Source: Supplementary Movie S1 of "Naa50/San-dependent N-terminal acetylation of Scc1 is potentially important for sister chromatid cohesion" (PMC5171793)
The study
The authors use Drosophila wings, embryos and cultured S2 cells to ask what Naa50/San does in dividing cells. In S2 cells they deplete proteins with double-stranded RNA (RNAi) and film the cells live.

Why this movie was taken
It is the control for movies of San-depleted cells. It shows a Drosophila S2 cell 96 h after control RNAi (the methods give dsRNA against GFP as the control), stably expressing GFP-Histone H2B (green, chromosomes/DNA) and α-Tubulin-mCherry (red, microtubules). There are three panels without name labels; judging by the merge, they are α-tubulin in grey (left), Histone H2B in grey (middle) and the merge (right). Images are maximum projections of 5 z-sections 0.8 µm apart, taken with a 100x objective on a Delta Vision system and deconvolved, one every 30 s. The printed clock (h:min:s) runs from 00:00:00 to 01:34:30. No scale bar is seen in the first and last frames.

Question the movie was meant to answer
How do the chromosomes and microtubules of a control-treated cell behave over the filmed period, and with what timing?

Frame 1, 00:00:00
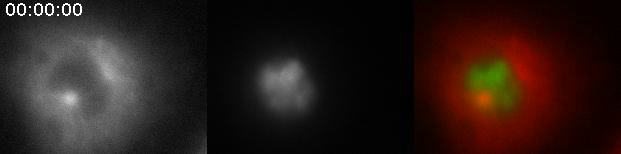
This Drosophila S2 cell is preparing to divide, most likely in prophase. H2B marks a lumpy, uneven chromatin mass, as expected when chromosomes are condensing, though individual chromosomes are not resolved. Tubulin fills the cytoplasm but stays low over most of the chromatin region, so the nuclear envelope probably still keeps soluble tubulin out. One bright tubulin focus lies at the nuclear edge, overlapping the chromatin in projection. It is probably a centrosome that has begun nucleating more microtubules. A broader, weaker tubulin enrichment flanks the opposite side of the nucleus and could be a second, out-of-focus aster or simply dense cytoplasmic microtubules.

Normally, once the nuclear barrier becomes permeable, microtubules from centrosomes and around chromatin build a bipolar spindle and capture kinetochores. Cohesin holds sister chromatids together against spindle pull, and the checkpoint delays anaphase until kinetochores are attached. The anaphase-promoting complex then triggers securin and cyclin B destruction, freeing separase to cut cohesin.

Earlier work linked San to sister-chromatid cohesion. Loss of cohesion would be expected to scatter chromatids and prolong checkpoint arrest. This control, given dsRNA unrelated to San, supplies the reference: how well chromosomes align, how long they wait, and whether sisters separate together.

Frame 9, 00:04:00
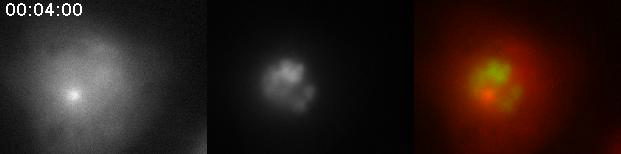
The nucleus has lost its permeability barrier, so the cell has passed from prophase into prometaphase. Tubulin over the chromatin stayed about a quarter below cytoplasmic level until 00:02:00, matched it by 00:03:00, passed it by 00:03:30 and was about a third above it at 00:04:00. The rapid, even entry suggests soluble tubulin diffusing through a leaky envelope, probably after Cdk1-driven disassembly of nuclear pores. Diffusion alone would stop at equality, so tubulin is probably also being concentrated where the spindle will form, either as short microtubules too dense to resolve or as bound free tubulin. In Drosophila embryos, free tubulin gathers in the nuclear space even when polymerisation is blocked (PMC4114980). In S2 cells, membranes persist around the nucleus in early prometaphase (PMC6003134), so this need not mean the envelope is gone.

H2B resolves into more distinct clumps with gaps between them, which fits continuing condensation. The clumps stay clustered, with no sign of alignment yet.

The tubulin focus persists and is brighter at 00:04:00, supporting an active centrosome. The opposite enrichment faded to a weak, diffuse patch, so a second pole remains unproven and no bipolar spindle is visible. This barrier loss gives a clear zero point for timing mitosis.

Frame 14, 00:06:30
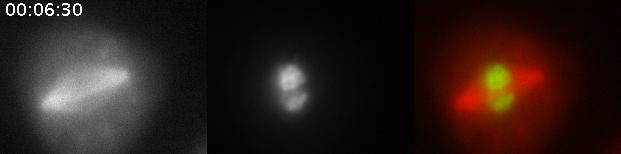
The cell has built a bipolar spindle and is gathering its chromosomes at the spindle middle, so it is well into prometaphase. Until 00:04:30 tubulin showed only the single focus. At 00:05:00 a thin microtubule bundle ran from it between the chromatin clumps. By 00:06:00 this was a thick spindle with two ends, about 2.5 min after the nuclear barrier failed. The spindle then lengthened further, probably through motor-driven sliding of antiparallel microtubules (kinesin-5), although a tilted spindle rotating into the focal plane would also look longer.

The far pole fits the early enrichment opposite the focus being a second centrosome, but in other work S2 cells can also focus a pole without one.

H2B-marked chromosomes draw in from the first pole's side and form two compact masses flanking the spindle axis, roughly perpendicular to it. This suggests kinetochore capture and congression. The gap and uneven outline show that a full metaphase plate has not formed.

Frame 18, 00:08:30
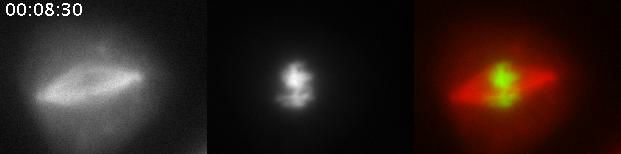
The cell is still in prometaphase, 5 min after the nuclear barrier failed, and is opening a single microtubule bundle into a hollow-looking spindle while it works its chromosomes toward a plate. Tubulin first marked mainly one thick bundle; by 00:08:30 it outlines a lens with bright edges around a dimmer core overlapping the larger chromatin mass. The spindle's overall width does not grow, so its microtubules are probably being regrouped around the chromosomes, perhaps as kinetochore fibres mature; rolling of the spindle could also expose the core. The spindle lengthened mostly before 00:07:30, then held nearly steady, suggesting that outward sliding and inward forces are approaching balance. Its axis also rocked.

The smaller H2B mass stretched toward one pole at 00:07:30–00:08:00, and by 00:08:30 the two masses are joined more closely, with short projections along the spindle axis. These could be chromosome arms, or chromosomes still oscillating under uneven kinetochore pull; rotation may contribute. Chromatin remains central, with no sister separation resolved and no flat plate yet.

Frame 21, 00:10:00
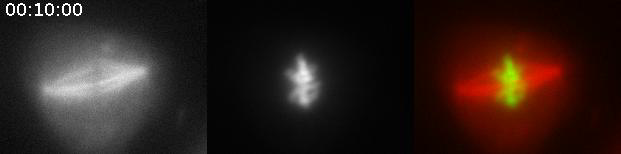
The cell is drawing its chromosomes into a single, still ragged plate, so it is in late prometaphase 6.5 min after the nuclear barrier failed. The two H2B masses fused by steps. The spread-out smaller mass compacted along the spindle axis by 00:09:00–00:09:30, leaving one column across the spindle by 00:10:00. Most kinetochores are probably being pulled toward balance between the poles. Short projections remain, either chromosome arms or chromosomes not yet settled, so full biorientation cannot be claimed.

The poles stay about the same distance apart and the chromatin stays midway as the spindle drifts slightly, which supports the force balance suggested earlier. Tubulin along the main bundle dips where it crosses the chromatin, as expected if many kinetochore fibres end there. The spindle keeps nearly the same width, but one bundle again dominates, so its hollow look a minute and a half earlier was probably partly rotation.

No sister separation is resolved, consistent with cohesion holding under tension.

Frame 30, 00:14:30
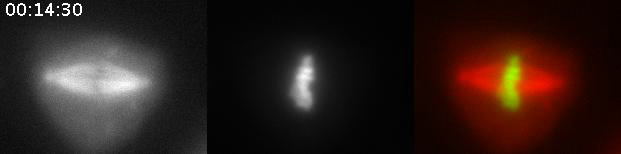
The cell has brought its chromosomes to a nearly complete metaphase plate, about 11 min after the nuclear barrier failed. H2B-marked projections mostly drew in by 00:11:30. One then reached toward a pole at 00:12:00 and was gone by 00:13:00, leaving a narrow, slightly bent plate by 00:14:00–00:14:30. The brief excursion could be a late chromosome oscillating before its kinetochores came under balanced pull, or just a flexible arm swinging out.

The spindle filled from one dominant bundle into a nearly symmetrical spindle shape, with a dimmer band of tubulin at the plate. Kinetochore fibres have probably thickened as more microtubules attached, although rolling of the spindle about its long axis could also expose more bundles. The poles kept nearly the same separation while the axis swung, so the inward–outward force balance is holding.

Sisters remain unseparated, so cohesion appears to be withstanding tension; these frames cannot show whether the checkpoint is already satisfied.

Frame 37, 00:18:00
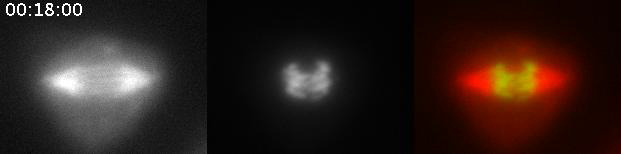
The cell has entered anaphase: sister chromatids are separating together, about 14 min after the nuclear barrier failed. The H2B plate held through 00:16:00 and was only slightly shorter and thicker at 00:17:00. By 00:17:30 it had widened along the spindle with a cleft opening at one end, and by 00:18:00 two matching chromatin groups faced the poles. Such an abrupt, synchronous split fits separase cutting cohesin once the checkpoint was satisfied and securin destroyed, and it argues that cohesion had held under tension until then.

The poles stayed about the same distance apart, so this is mainly anaphase A, chromatids moving poleward. Tubulin now concentrates in two wedges between poles and chromatids and is dimmer between the groups, as expected of shortening kinetochore fibres. In other S2 work, kinesin-13 depolymerases and poleward flux drive this shortening. Chromatin still joining the groups is probably trailing arms, though lagging chromatids cannot yet be excluded.

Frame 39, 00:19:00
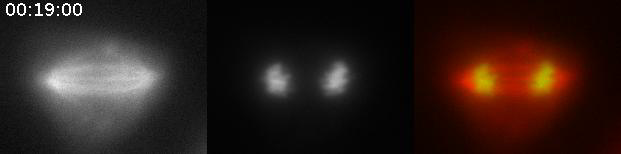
The cell is in mid-anaphase A, drawing its two sets of chromatids apart at a steady pace. H2B shows the groups fully parted by 00:18:30, and their spacing more than doubles over the minute, with similar gains in each half. The poles separate too, but by only about a fifth as much, so shortening of the kinetochore fibres accounts for most of the motion while slight spindle elongation has already begun. In other S2 work, anaphase A and B overlap in this way (PMC3080273). In step, the bright tubulin wedges between chromatids and poles shrink and dim, as expected if kinetochore microtubules are being dismantled.

No chromatin is visible between the groups at 00:19:00, so the chromatin joining them earlier was most likely trailing arms, and no lagging chromatid or bridge is detectable. Short projections toward the midzone fit arms dragged behind kinetochores.

Thin tubulin bundles now run between the groups. These are probably interpolar microtubules beginning to organise into a central spindle, perhaps as falling Cdk1 activity lets bundling proteins act, though loss of the brighter kinetochore fibres could also simply unmask them.

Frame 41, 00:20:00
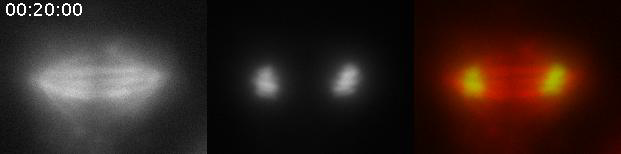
The cell is moving from anaphase A into anaphase B: it now drives the chromatids apart by lengthening the whole spindle. From 00:19:00 to 00:19:30 the H2B groups separated faster than the poles did, so kinetochore fibres were still shortening. By 00:20:00 their motion had slowed and the chromatid-to-pole distance had nearly stopped shrinking, while the tubulin-marked spindle was clearly longer than a minute earlier, although blunt, dimming poles make its ends less certain.

Tubulin has faded at the poles and gained in thick bundles between the chromatid groups, which strengthens the view that a central spindle is being built rather than merely unmasked. In Drosophila embryos, suppressing depolymerisation at the minus ends lets outward sliding of interpolar microtubules, attributed to kinesin-5, push the poles apart; S2 cells suppress this poleward flux only partly, and elongate faster the more they do (PMC3080273). A similar switch is probable here. The narrow dim tubulin band at the equator may mean that relatively few microtubules yet cross it.

Chromatin remains compact with no visible laggards, and no cleavage furrow can be identified.

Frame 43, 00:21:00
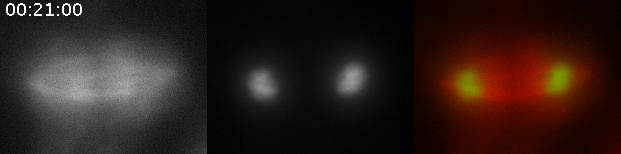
The cell is in anaphase B, with spindle elongation now carrying the chromatid groups apart. Between 00:20:00 and 00:21:00 the H2B groups moved apart by roughly a tenth, more slowly than in anaphase A. The tubulin-marked ends moved apart at least as much, so the chromatid-to-pole distance did not shrink. This supports the earlier reading that kinetochore-fibre shortening has largely finished and that sliding of interpolar microtubules, probably by kinesin-5, now dominates. The faint ends limit precision.

Tubulin also changed from distinct bundles to a dimmer, broader haze, with the strongest signal left along one side of the midzone, flanking the dim equatorial band. Spindle microtubules are probably being dismantled and splaying outward while some bundles persist, but defocus or bleaching could contribute. The earlier gain in thick midzone bundles therefore did not continue steadily, and a mature central spindle is not yet shown.

H2B stays compact, without visible laggards or signs of decondensation, and no furrow is identifiable.

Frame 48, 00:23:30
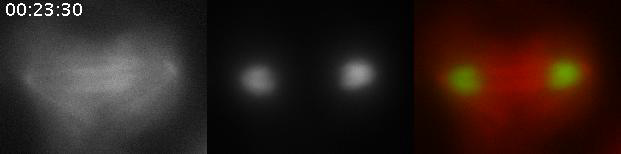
The cell is in late anaphase B, reorganising its spindle into a midzone array as elongation slows. H2B shows the chromatid groups moving only about a tenth farther apart in 2.5 min, a gain that took about 1 min before. The tubulin-marked poles barely separate, so outward sliding is probably nearing its limit. Any small remaining chromatid-to-pole shortening lies within the uncertainty of the blurred edges.

The dim equatorial tubulin band filled in by about 00:22:00–00:22:30, and roughly parallel bundles now cross between the groups as surrounding tubulin fades. This supports central spindle assembly, probably through antiparallel crosslinking by PRC1/Feo and centralspindlin. Small polar foci with faint rays suggest astral microtubules regrowing, or being unmasked.

By 00:23:00–00:23:30 the cytoplasmic tubulin outline dips inward on one side near the equator. This may be an early, one-sided furrow, but the cell edge is unlabelled. The H2B groups look rounder and softer, which could be early nuclear reassembly or defocus; no laggards are visible.

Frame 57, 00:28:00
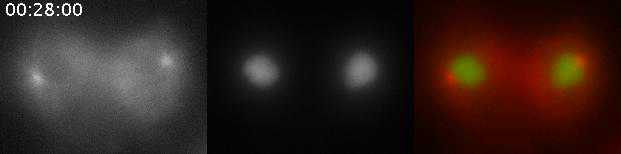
The cell is now in telophase: spindle elongation has ended, two nuclei are probably re-forming, and cytokinesis appears to have begun. The H2B masses moved about a tenth farther apart until roughly 00:26:00, then drifted back to their starting spacing. The polar tubulin foci drew inward even more and now sit against the outer sides of the masses. They have brightened, supporting centrosomes that are nucleating astral microtubules again, although better focus could contribute.

By 00:28:00 a tubulin-poor oval coincides with one rounded H2B mass, less clearly with the other. The rebuilt envelope is probably starting to exclude tubulin again, though compact chromatin alone could displace it. Decondensation is not evident.

The cytoplasm is now two-lobed, with a waist on both sides of the equator, as expected if an actomyosin ring is constricting. The earlier one-sided dip did not deepen steadily. Parallel midzone bundles have blurred into haze, so the central spindle is disassembling or out of focus; no midbody is resolved.

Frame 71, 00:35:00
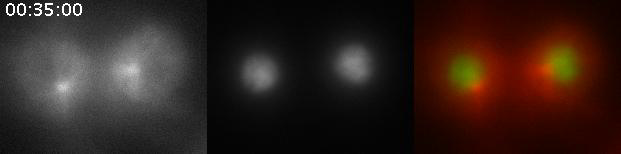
The two daughters are reversing their internal polarity: each centrosome travels from the outer, former-pole side of its nucleus to the side facing its sister. The tubulin foci stay polar until about 00:29:00, overlap the H2B masses by 00:31:30–00:32:30, and reach their inner edges by 00:35:00. One moves fairly steadily, while the other makes most of its shift after 00:32:30. The nuclei keep almost the same spacing, so the foci pass around, above or below them, or rotate with them. Dynein pulling on astral microtubules is a likely driver. In other animal cells, centrioles can approach the midbody late in cytokinesis, but any role in abscission here is a guess.

A tubulin-poor cleft now separates the two lobes, supporting furrow ingression. No midbody is resolved, and completed abscission cannot be claimed.

The H2B masses look slightly larger and more mottled by 00:34:00–00:35:00, perhaps beginning decondensation, although a focus change could also alter their texture.

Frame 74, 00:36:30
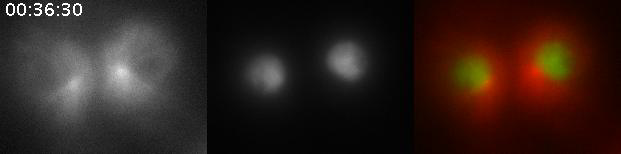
Each daughter now moves its centrosome and nucleus together toward its sister. After holding their spacing during the centrosome's trip around the nucleus, the H2B masses come about 15% closer over 1.5 min, progressively and from both sides. The tubulin foci approach each other by nearly a third, gaining slightly on their nuclei. This order suggests that centrosomes lead and nuclei follow, probably through dynein and the links that tether centrosomes to the nuclear envelope. The tubulin-poor cleft narrows a little, so the daughters drawing together could account for part of the motion.

The asters are also reorganising: microtubules fan from the inner foci along the flanks of each nucleus, most clearly in one daughter, where the tubulin-poor nuclear oval is better defined. This supports interphase-like arrays growing around re-formed nuclei, though better focus could sharpen them.

No midbody is resolved across the cleft, so abscission remains untested, and H2B shows no convincing further decondensation.

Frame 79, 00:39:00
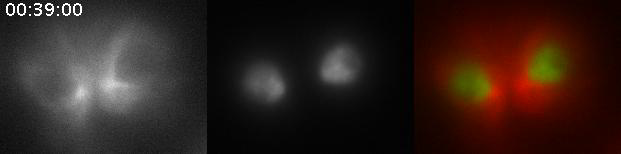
Each daughter's centrosome now runs ahead of its nucleus toward the sister. The tubulin foci draw steadily closer, by roughly a third in 2.5 min. The nuclei lag: the H2B masses stop approaching, drift a few per cent apart by 00:37:30–00:38:00, then close again by about a tenth by 00:39:00. The nuclear approach reported last time therefore paused, and centrosome and nucleus briefly stopped moving as a unit.

As the approach resumes at 00:38:30–00:39:00, both H2B masses look less round, and each narrows toward its own centrosome. The nuclei are probably being tugged through dynein and envelope-linked microtubules while something else resists their movement, although nuclear rotation could also present a pointed profile. One H2B mass also opens a dim pocket on the side away from its centrosome, perhaps a re-forming nucleolus or chromatin beginning to loosen.

Microtubules from one focus sharpen into two arms embracing the tubulin-poor nuclear region, and the sister's nuclear oval also becomes clearer. This strengthens the view that interphase-like arrays are growing around sealed, tubulin-excluding nuclei.

The two asters converge on the narrowed cleft, probably near the intercellular bridge. No midbody is resolved, so abscission cannot be judged.

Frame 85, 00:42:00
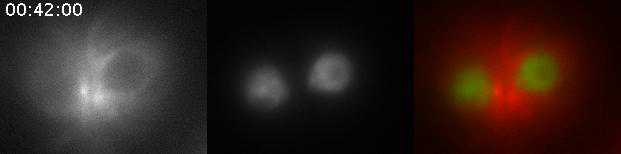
One daughter now closes most of the remaining distance: its centrosome and nucleus move toward the sister, whose own centrosome and nucleus barely shift. The tubulin foci approach by nearly half, mostly before 00:41:00, then stay close without merging. The H2B masses come about 15% closer, mainly between 00:39:30 and 00:41:00. The nuclear approach therefore continues, so the earlier uncoupling of nucleus and centrosome was temporary, at least in this daughter. Dynein pulling through envelope tethers could do this, but the whole daughter may instead be pressing back against its sister, since the tubulin-poor cleft shrinks to a thin gap.

The moving daughter's chromatin is loosening: its H2B area grows by roughly a quarter from 00:39:00 without its edge blurring, as expected of an importing, expanding nucleus. From about 00:40:00 its H2B surrounds a dimmer round centre, developing from the earlier dim pocket. This is probably a nucleolus re-forming as rRNA transcription resumes, although a focus change could help reveal it. Tubulin outlines the nucleus almost completely by 00:42:00, strengthening the case for a sealed nucleus within an interphase-like array. The sister's nuclear outline fades, perhaps through defocus. No midbody is resolved, so abscission remains untested.

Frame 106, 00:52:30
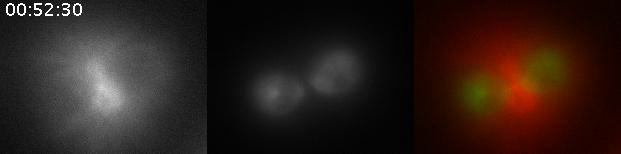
Both daughters stay in early interphase, but further nuclear growth cannot be shown here. Each H2B mass looks wider by roughly a fifth while dimming and becoming patchier, as decondensation in expanding nuclei would give. The total H2B signal hardly changes, however, and the nucleus that had been sharp loses edge sharpness as it widens, so leaving focus probably explains much of this. The nuclear centres approach only slightly, so the wider outlines account for much of the narrowing gap. Both nuclei carry small tips toward the sister early on; one becomes most distinct around 00:49:00–00:51:00, perhaps still tugged by centrosome-linked microtubules. Its tubulin-poor oval is clear again at 00:45:30, supporting defocus, not barrier loss, as the cause of its earlier fading.

The two tubulin foci, distinct at 00:44:00, blend by about 00:47:00–00:49:00 and then become a bar lying between the nuclei. The asters have probably packed their microtubules against the daughter boundary, or the centrosomes overlap in projection.

The tubulin-poor cleft is no longer resolved. Tightly pressed or overlapping daughters could explain this, but so could furrow regression. Without a membrane marker or visible midbody, completed cytokinesis remains unproven.

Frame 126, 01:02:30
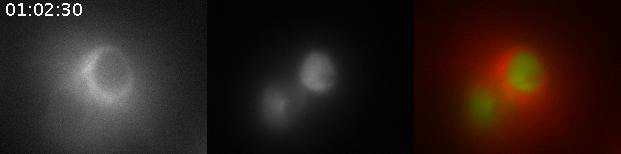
The daughters remain in early interphase, and one nucleus now clearly sits inside a cage of microtubules. The tubulin-marked bar between the nuclei curves into a crescent by 00:57:30–00:59:00 and closes around this nucleus by 01:01:00, so much of the bar probably belonged to this daughter's array. The sharp tubulin-poor interior strengthens the case for a sealed envelope. Tubulin stays strongest along the sister-facing side, perhaps near the centrosome, but no discrete focus is resolved.

H2B sharpens first on this nucleus's inner side, then throughout, while the sister nucleus stays blurred and loses its inward tip. The nuclear pair turns, and its centres come roughly 15% closer in projection. The daughters may be rolling over each other, although focus drift across nuclei at different heights also fits.

Back in focus, this nucleus covers about the same area as when it was last sharp, near 00:42:00, so no net growth is seen over those 20 min. Its H2B remains mottled but fills the oval, consistent with chromatin that had already loosened. Completed cytokinesis is still unproven.

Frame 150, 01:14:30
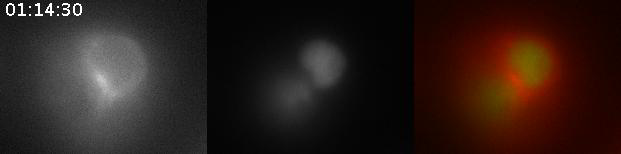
The better-focused daughter stays in early interphase while its microtubules regroup on the side facing the sister. Nuclear growth is not shown. The tubulin outline around its nucleus widens by more than a quarter, mostly from 01:06:30 to 01:12:30, but H2B widens by only about a tenth as it becomes smoother and dimmer. Over the same minutes the tubulin rim fades until the interior is almost as bright as its edge. A nucleus rising or rolling out of the sampled planes, seen through overlying cytoplasm, explains this better than expansion. A little import-driven growth remains possible.

The tubulin crescent gathers into one focus by 01:06:30–01:08:30, probably the centrosome. The focus then shifts along the nuclear edge and by 01:14:30 is a short bar between the nuclei, while the rest of the cage fades. The bar lies across the line joining the nuclei, so it looks more like microtubules packed along the daughter boundary than a midbody bundle. The nucleus is flattened beside it, perhaps by pressure from this array or the sister.

The sister nucleus is too blurred to judge, and completed cytokinesis remains unproven.

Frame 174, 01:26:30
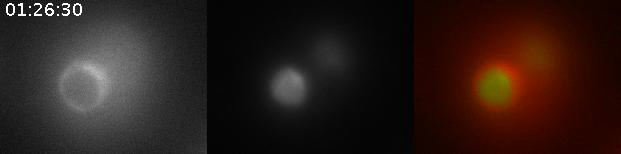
Both daughters are in interphase, each with its own microtubule cage around a tubulin-excluding nucleus. The sister nucleus, too blurred to judge before, is sharp from 01:20:30, with a complete tubulin ring. Since the first nucleus blurs as this one sharpens, the pair is probably passing through focus at different heights, not losing or gaining chromatin.

H2B fills the sister nucleus except for a dim pocket between about 01:17:30 and 01:22:30, probably a nucleolus that then leaves the sampled planes. Its ring becomes rounder without clearly widening, so growth is not shown. The first nucleus's tubulin outline widens until about 01:18:30 and then shrinks again; its H2B follows only weakly. That reversal fits blur or rolling, not growth.

The bar between the nuclei gives way to a bright arc on the sister's cage, so it may have included microtubules from both daughters. The nuclei turn and move slightly apart in projection, perhaps as the daughters relax or roll. No midbody is resolved, so abscission remains unproven.

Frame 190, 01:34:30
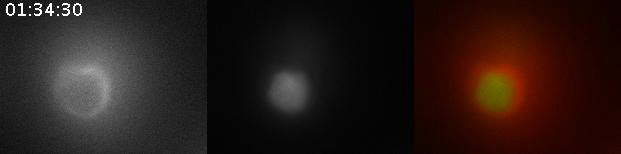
The daughter in focus stays in interphase, and its nucleus may be enlarging slowly. Its tubulin ring and its H2B each widen by only about a tenth, H2B dimming slightly. Import-driven growth with chromatin loosening would fit, but the ring also loses contrast away from its bright arc, so slight focus drift could produce a change this small. Tubulin remains lower inside than along the ring, so the nuclear barrier probably holds. The array stays asymmetric, with its brightest arc on the side where the sister lay and later extending along that flank; this probably reflects a nearby centrosome, though no focus is resolved.

The other nucleus fades to near invisibility by about 01:32:00, its haze shifting slightly toward this one. It is probably leaving the sampled depth as the daughters roll, not losing chromatin.

The movie ends without proof of abscission. It does give the control timing: about 14 min from nuclear barrier loss to synchronous sister separation, with no visible laggards, then over an hour without re-entry into mitosis.

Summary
The spindle aligns chromosomes by balancing microtubule forces on sister chromatids held together by cohesin, then separates them once that link is cut. Here tubulin flooded the nuclear region by 00:03:30 and rose above its cytoplasmic level, showing that the nuclear barrier had failed. A bipolar spindle formed by 00:06:00, initially beside one dominant tubulin focus. H2B-marked chromosomes gathered into one column by 00:10:00 and a nearly complete plate by 00:14:30. Sisters began separating at about 00:17:30, probably as separase cut cohesin. Chromatids first moved mainly poleward while the poles spread only a little (anaphase A, to about 00:19:30). Spindle lengthening then took over (anaphase B), slowing by 00:23:30 as midzone bundles crossed between the groups. By 00:28:00 the cytoplasm was two-lobed and tubulin-excluding nuclei were probably re-forming. Both tubulin foci, probably centrosomes, moved to the sister-facing sides of their nuclei by 00:35:00 and closed together by 00:42:00, as chromatin loosened in the better-focused nucleus. Interphase-like microtubule cages then surrounded the nuclei until 01:34:30, with little further nuclear growth that focus drift could not explain.

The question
The movie answers clearly for chromosomes and spindle in this one cell. From nuclear barrier loss, a spindle took about 2.5 min, a nearly complete plate about 11 min, and anaphase onset about 14 min (frames 00:03:30, 00:06:00, 00:14:30, 00:17:30). The sister groups separated synchronously and were fully apart by 00:18:30, with no visible laggards or bridges from 00:19:00. Cohesion therefore appears to have held until anaphase, without chromatid scattering or prolonged arrest. In the paper's first San-depleted movie, by contrast, chromosomes stay scattered along a bipolar spindle for the whole hour filmed. Mitotic exit is answered only partly: no midbody or membrane is visible, and focus drift obscures late nuclei. One cell cannot give the normal range: the control filmed at 72 h (Movie S7) takes about 40 min from tubulin entry to sister separation.

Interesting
1. Both tubulin foci cross from the polar to the sister-facing side of their nuclei (00:29:00–00:35:00). This could aid late cytokinesis or reset daughter polarity. In mammalian cells, centrioles also travel along the new nuclear envelope toward the bridge, yet abscission does not require their arrival (PMC2893098). I am fairly sure of the movement, unsure of its function. Test with a centriole marker, dynein depletion and centrosome ablation, scoring abscission.

2. One focus dominates before the spindle forms, and the second pole is clear only by 00:06:00. The centrosomes may mature unequally, or the second pole may self-organise without one. Confidence is low, because the other centrosome could be out of focus. Test with full-depth imaging of centriole and γ-tubulin markers.

3. The tubulin-poor cleft between daughters fades by about 00:45:00, as the asters meet and nuclei sit close together. The daughters may press and roll together while joined by a bridge, or the furrow may have regressed into a binucleate cell. Separate nuclear cages fit either. Another control (Movie S11) instead keeps a narrow tubulin bridge between well-separated nuclei, so this cell is not simply typical. Confidence is low. Test with membrane and septin or anillin markers, and by photobleaching one daughter's cytoplasm to check for exchange.

